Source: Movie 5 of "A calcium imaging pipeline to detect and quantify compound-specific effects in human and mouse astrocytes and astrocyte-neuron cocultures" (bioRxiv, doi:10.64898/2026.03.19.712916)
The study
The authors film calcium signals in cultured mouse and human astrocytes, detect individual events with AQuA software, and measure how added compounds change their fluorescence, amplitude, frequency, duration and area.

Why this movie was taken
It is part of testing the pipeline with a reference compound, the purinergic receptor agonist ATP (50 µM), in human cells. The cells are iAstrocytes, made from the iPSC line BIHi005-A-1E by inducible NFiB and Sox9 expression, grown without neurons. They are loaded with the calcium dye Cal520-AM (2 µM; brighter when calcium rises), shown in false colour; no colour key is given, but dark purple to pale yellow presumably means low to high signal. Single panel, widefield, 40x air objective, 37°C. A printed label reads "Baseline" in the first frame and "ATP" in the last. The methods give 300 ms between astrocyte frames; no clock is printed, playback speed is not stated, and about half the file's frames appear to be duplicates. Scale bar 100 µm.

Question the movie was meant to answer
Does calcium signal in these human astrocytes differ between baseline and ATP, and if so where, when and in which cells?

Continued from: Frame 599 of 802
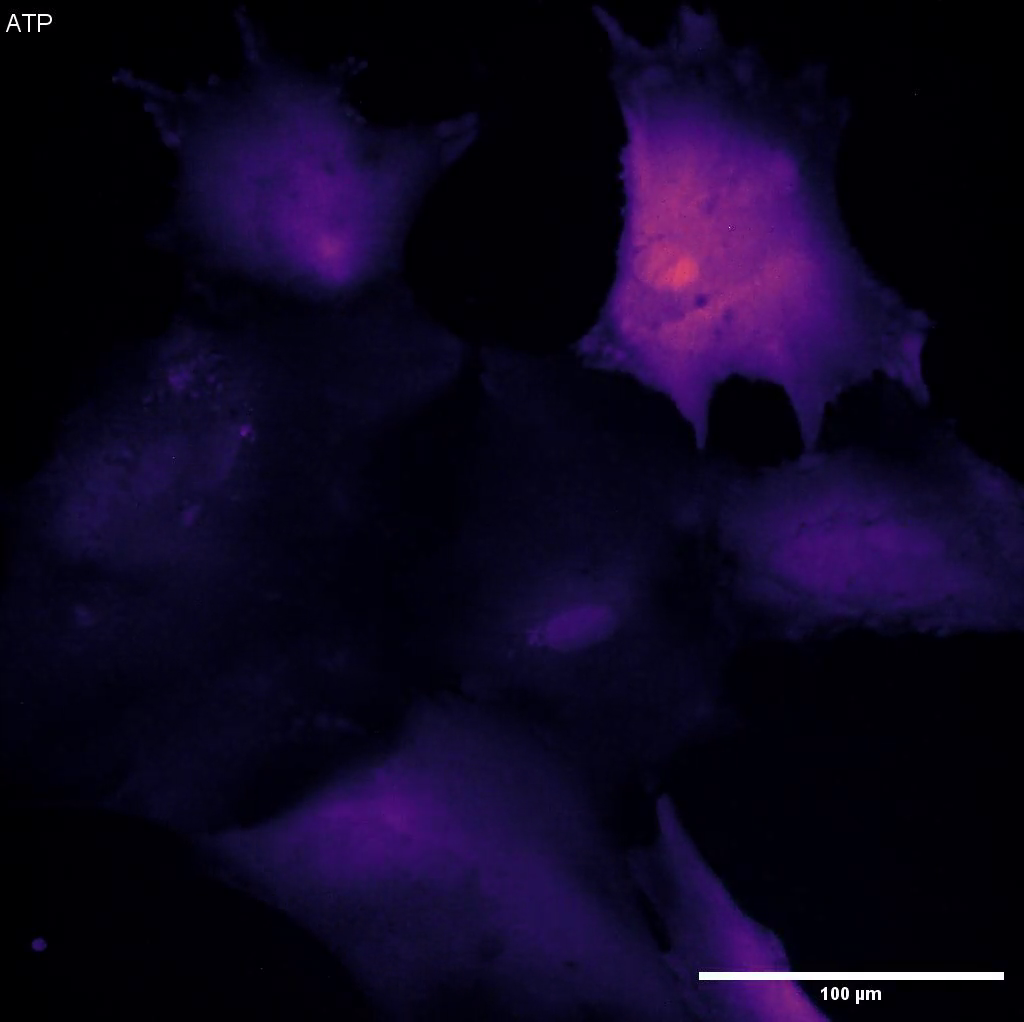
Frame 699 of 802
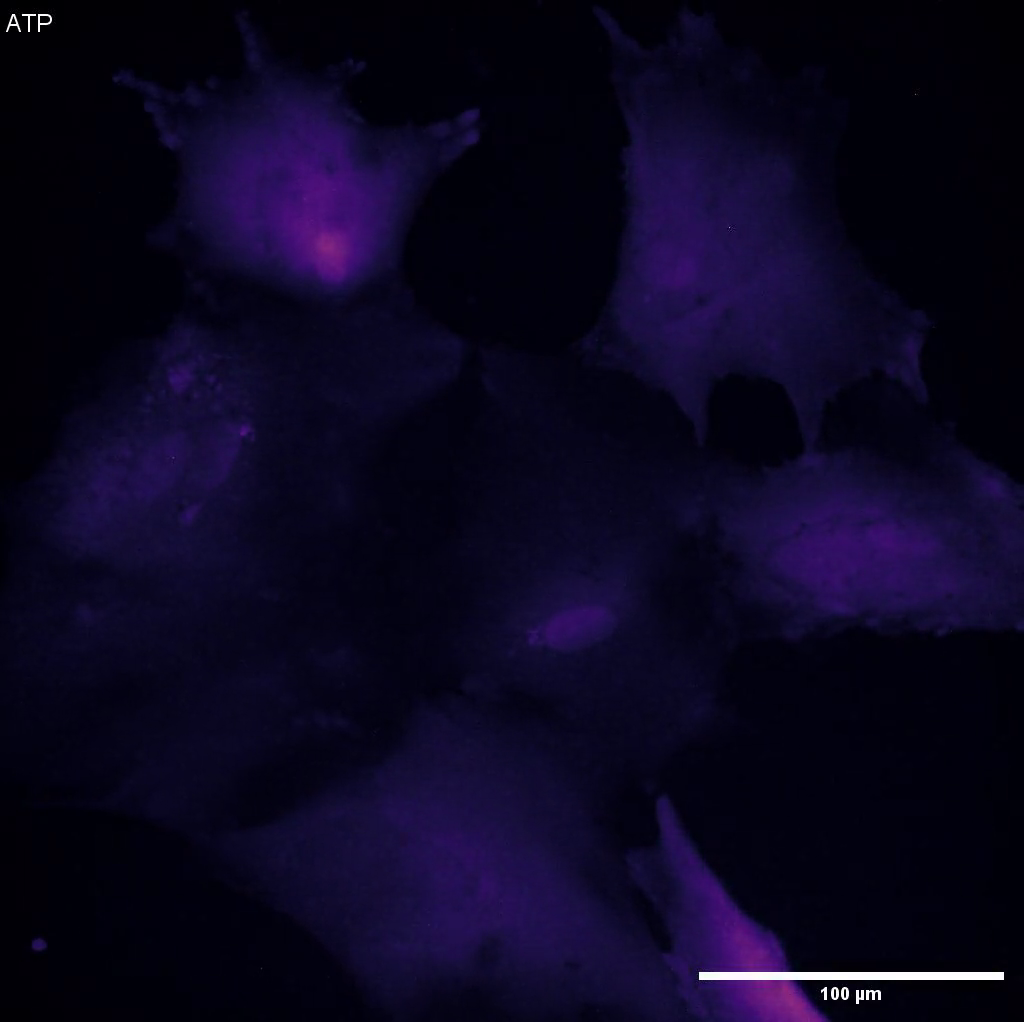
These cells now signal independently again, several firing as others recover, so the synchrony seen after ATP has not returned. The right-hand cell, nearly quiet in the last interval, produces three body-wide Cal520 highs about 4-5.5 s apart. All are much weaker than its ATP surge, but the spacing is close to its baseline rhythm. Its oscillator was therefore paused rather than lost, probably as stores refilled or IP3 receptors recovered.

The touching upper right cell falls throughout, slowing midway before dropping close to rest. Calcium entry or residual release may have briefly offset pumping; its neighbour's peaks bring no matching rises, which again argues against strong coupling.

The narrow cell reverses its long decline with a second transient that builds over 2-3 s, showing that its ER still holds releasable calcium. In the lowest cell one rise passes from left to centre to right, and a weaker one later runs the other way, centre first and left last, so it can start at either end. The upper left cell keeps oscillating every 5-6 s around its lower-end hot spot, with shrinking peaks. The left-hand cell cycles on at about 4 s intervals, weakly. Lingering ATP could contribute to this activity. The central cell stays flat.

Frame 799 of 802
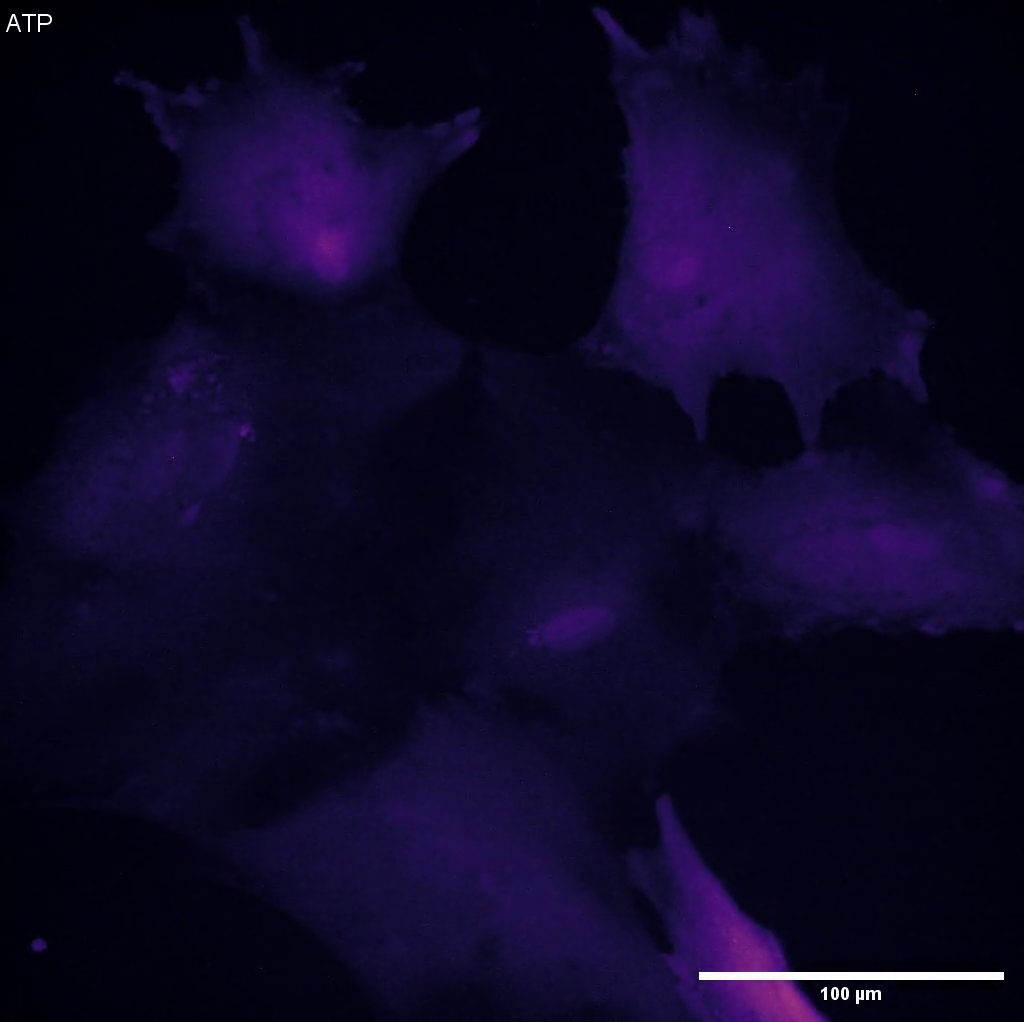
The upper right cell fires a third calcium transient in the ATP segment, showing that its ER can still be refilled and discharged. From near rest, Cal520 climbs across the whole body within about 3 s, brightest over the nuclear oval, then falls more slowly as pumping outpaces release. Its three peaks are almost evenly spaced, about 25 s apart, hinting at slow oscillation paced by store refilling or IP3-receptor recovery, but three events cannot prove it.

The narrow cell is low during this peak, having cleared its second transient, and fires a third time as the upper right cell recovers. It showed no transient in the minute before ATP, so it has become active since. The right-hand cell's body-wide highs dwindle. The lowest cell makes two modest rises, the first again running from its right and centre to its left. The upper left cell fades around its hot spot. The left-hand cell still cycles about every 4 s, faintly, and the central cell stays flat.

ATP's clearest association is therefore a brief near-synchronous rise in all seven cells, followed by independent activity. Without a vehicle control, disturbance from the addition itself remains possible.

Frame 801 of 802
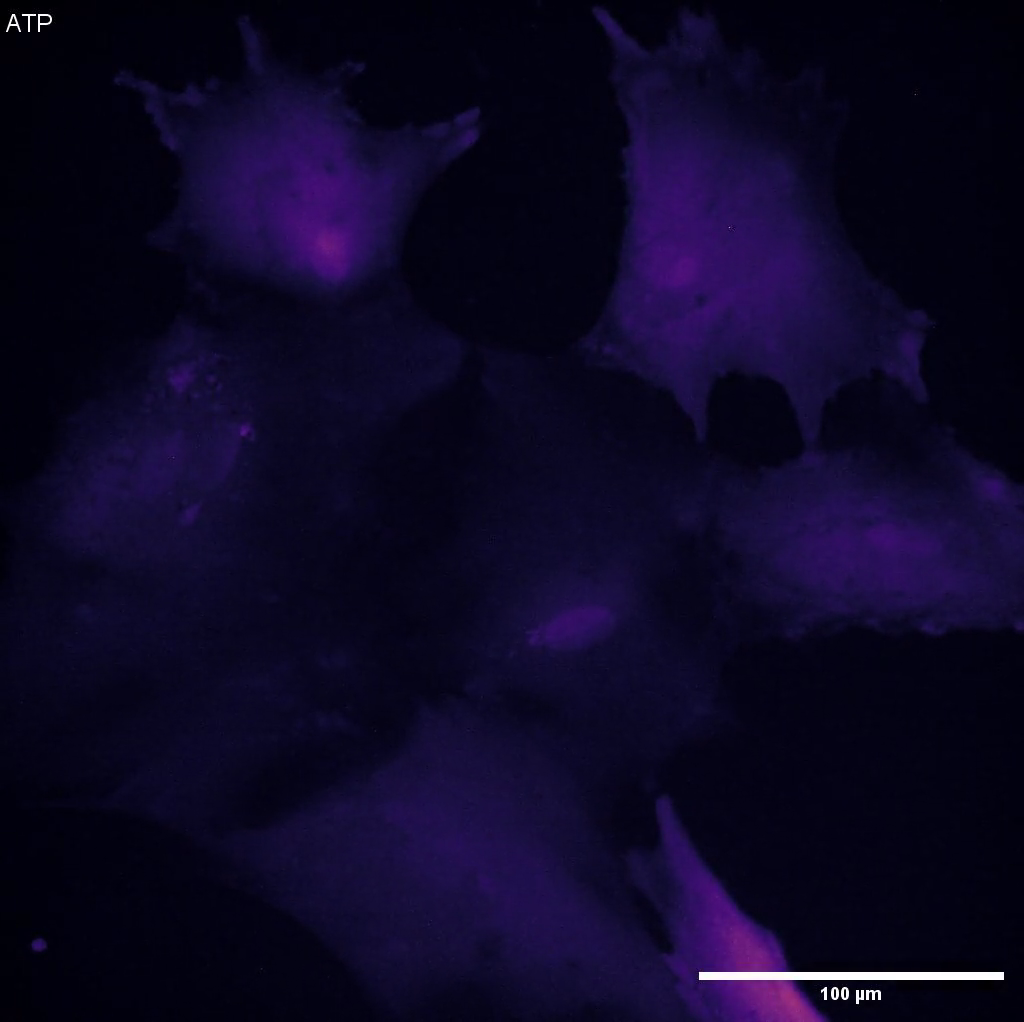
The cells do not visibly change calcium state over these last 0.3 s; any differences in Cal520 are no larger than frame-to-frame flicker. That fits the pace of most events here, in which release and pumping shift the signal over seconds.

The recording therefore stops with the cells out of step. The narrow cell is still high in its latest transient, the upper right cell is partway through recovery, and the upper left cell keeps its lower-end hot spot. The right-hand and lowest cells are only modestly bright, the left-hand cell is between its small cycles, and the central cell is faint. This supports the earlier reading that the shared rise after the ATP label was brief and did not leave the cells synchronised. The faint cells need not be at lower calcium than at baseline, because bleaching or dye loss could also have dimmed this non-ratiometric dye by now.

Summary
These human astrocytes signal through cytosolic calcium. Probably, IP3 receptors release it from the ER, nearby stores amplify the release, and SERCA and plasma-membrane pumps clear it; the movie shows only the calcium. Every second file frame is a new image, so with 300 ms acquisition one file frame is about 0.15 s and each segment lasts about 60 s.

Before ATP (frames 1-402), cells acted independently: the left-hand cell cycled every 3-3.5 s, the right-hand cell fired bursts with peaks 4-5 s apart, the upper cells produced long transients, and the narrow cell was silent. After an unfilmed gap, ATP is labelled at frame 403. About 2.4-3 s later (frames 419-423) all seven cells rose nearly together, just as the haze over bare glass dropped. Calcium then mostly cleared by frame 499, at different rates. From about frame 500 to the end, cells fired out of step again.

Steady cells lose about a third of their signal during baseline, so bleaching or falling illumination contributes to slow dimming. It cannot explain the central cell's 40% fall in the first 5 s, when the upper cells lost only about a tenth.

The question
Yes, for timing. Baseline transients were unsynchronised, with at most three of seven cells rising within 3 s (frames 77, 127, 315, 383), whereas all seven rose at frames 419-429. The left-hand, central and right-hand cells led, and the upper ones followed within about a second. The right-hand and narrow cells rose strongly, the lowest about doubled, and the central oval rose by more than half. The left-hand cell's ovals and body rose together instead of in its usual sequence. The rise had largely faded by frame 499. ATP did not produce consistently larger events; several baseline peaks were as bright or brighter.

The movie cannot establish the exact latency, or that ATP itself caused the rise: there is an unfilmed join, the moment of addition is only guessed from the haze, there is no vehicle control, and the display clips bright and very dark signals. In the study's other ATP recordings cells also surge about 3.5-6 s after the label. In its Tau recording the background also changes without a shared rise at that moment. This favours ATP, but the cultures differ. This movie shows one field of seven cells.

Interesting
1. Some cells start their rises repeatedly at one site: the upper left cell's lower end, the left of the right-hand cell's body, and the nuclear side of the left-hand cell. The lowest cell instead runs left to right in some events (frames 37, 155) and right to left in others (about 217-241, 655, 705). Clustered IP3 receptors or dense ER could fix a site, and uneven recovery could move it. I am fairly sure of the order, less of the cause. Test with ER-targeted sensors, uniform IP3 uncaging and IP3-receptor staining.

2. Touching cells showed no cycle-by-cycle spread: the right-hand cell's bursts brought no matching peaks in the upper right or central cell. The central cell did brighten slowly around that neighbour's first surge, so weak transfer remains possible. I am moderately sure coupling is weak. Test with dye transfer, connexin 43 staining and single-cell uncaging.

3. The shared rise seems to reset rhythms. The left-hand cell skipped a beat, then cycled at about 5.4 s and later about 4 s instead of 3-3.5 s, with smaller peaks. The right-hand cell paused, then resumed near its old 4-5 s spacing. The upper left cell went from one long plateau to shrinking peaks every 5-6 s, the lowest fired about seven times instead of three, and the narrow cell began firing. Altered IP3 levels or store refilling could do this. I am sure of the timings but not that ATP caused them. Test with vehicle additions, P2Y1 and P2Y2 blockers (the receptors behind ATP signals in foetal human astrocytes, PMC5601250) and longer ratiometric recordings.

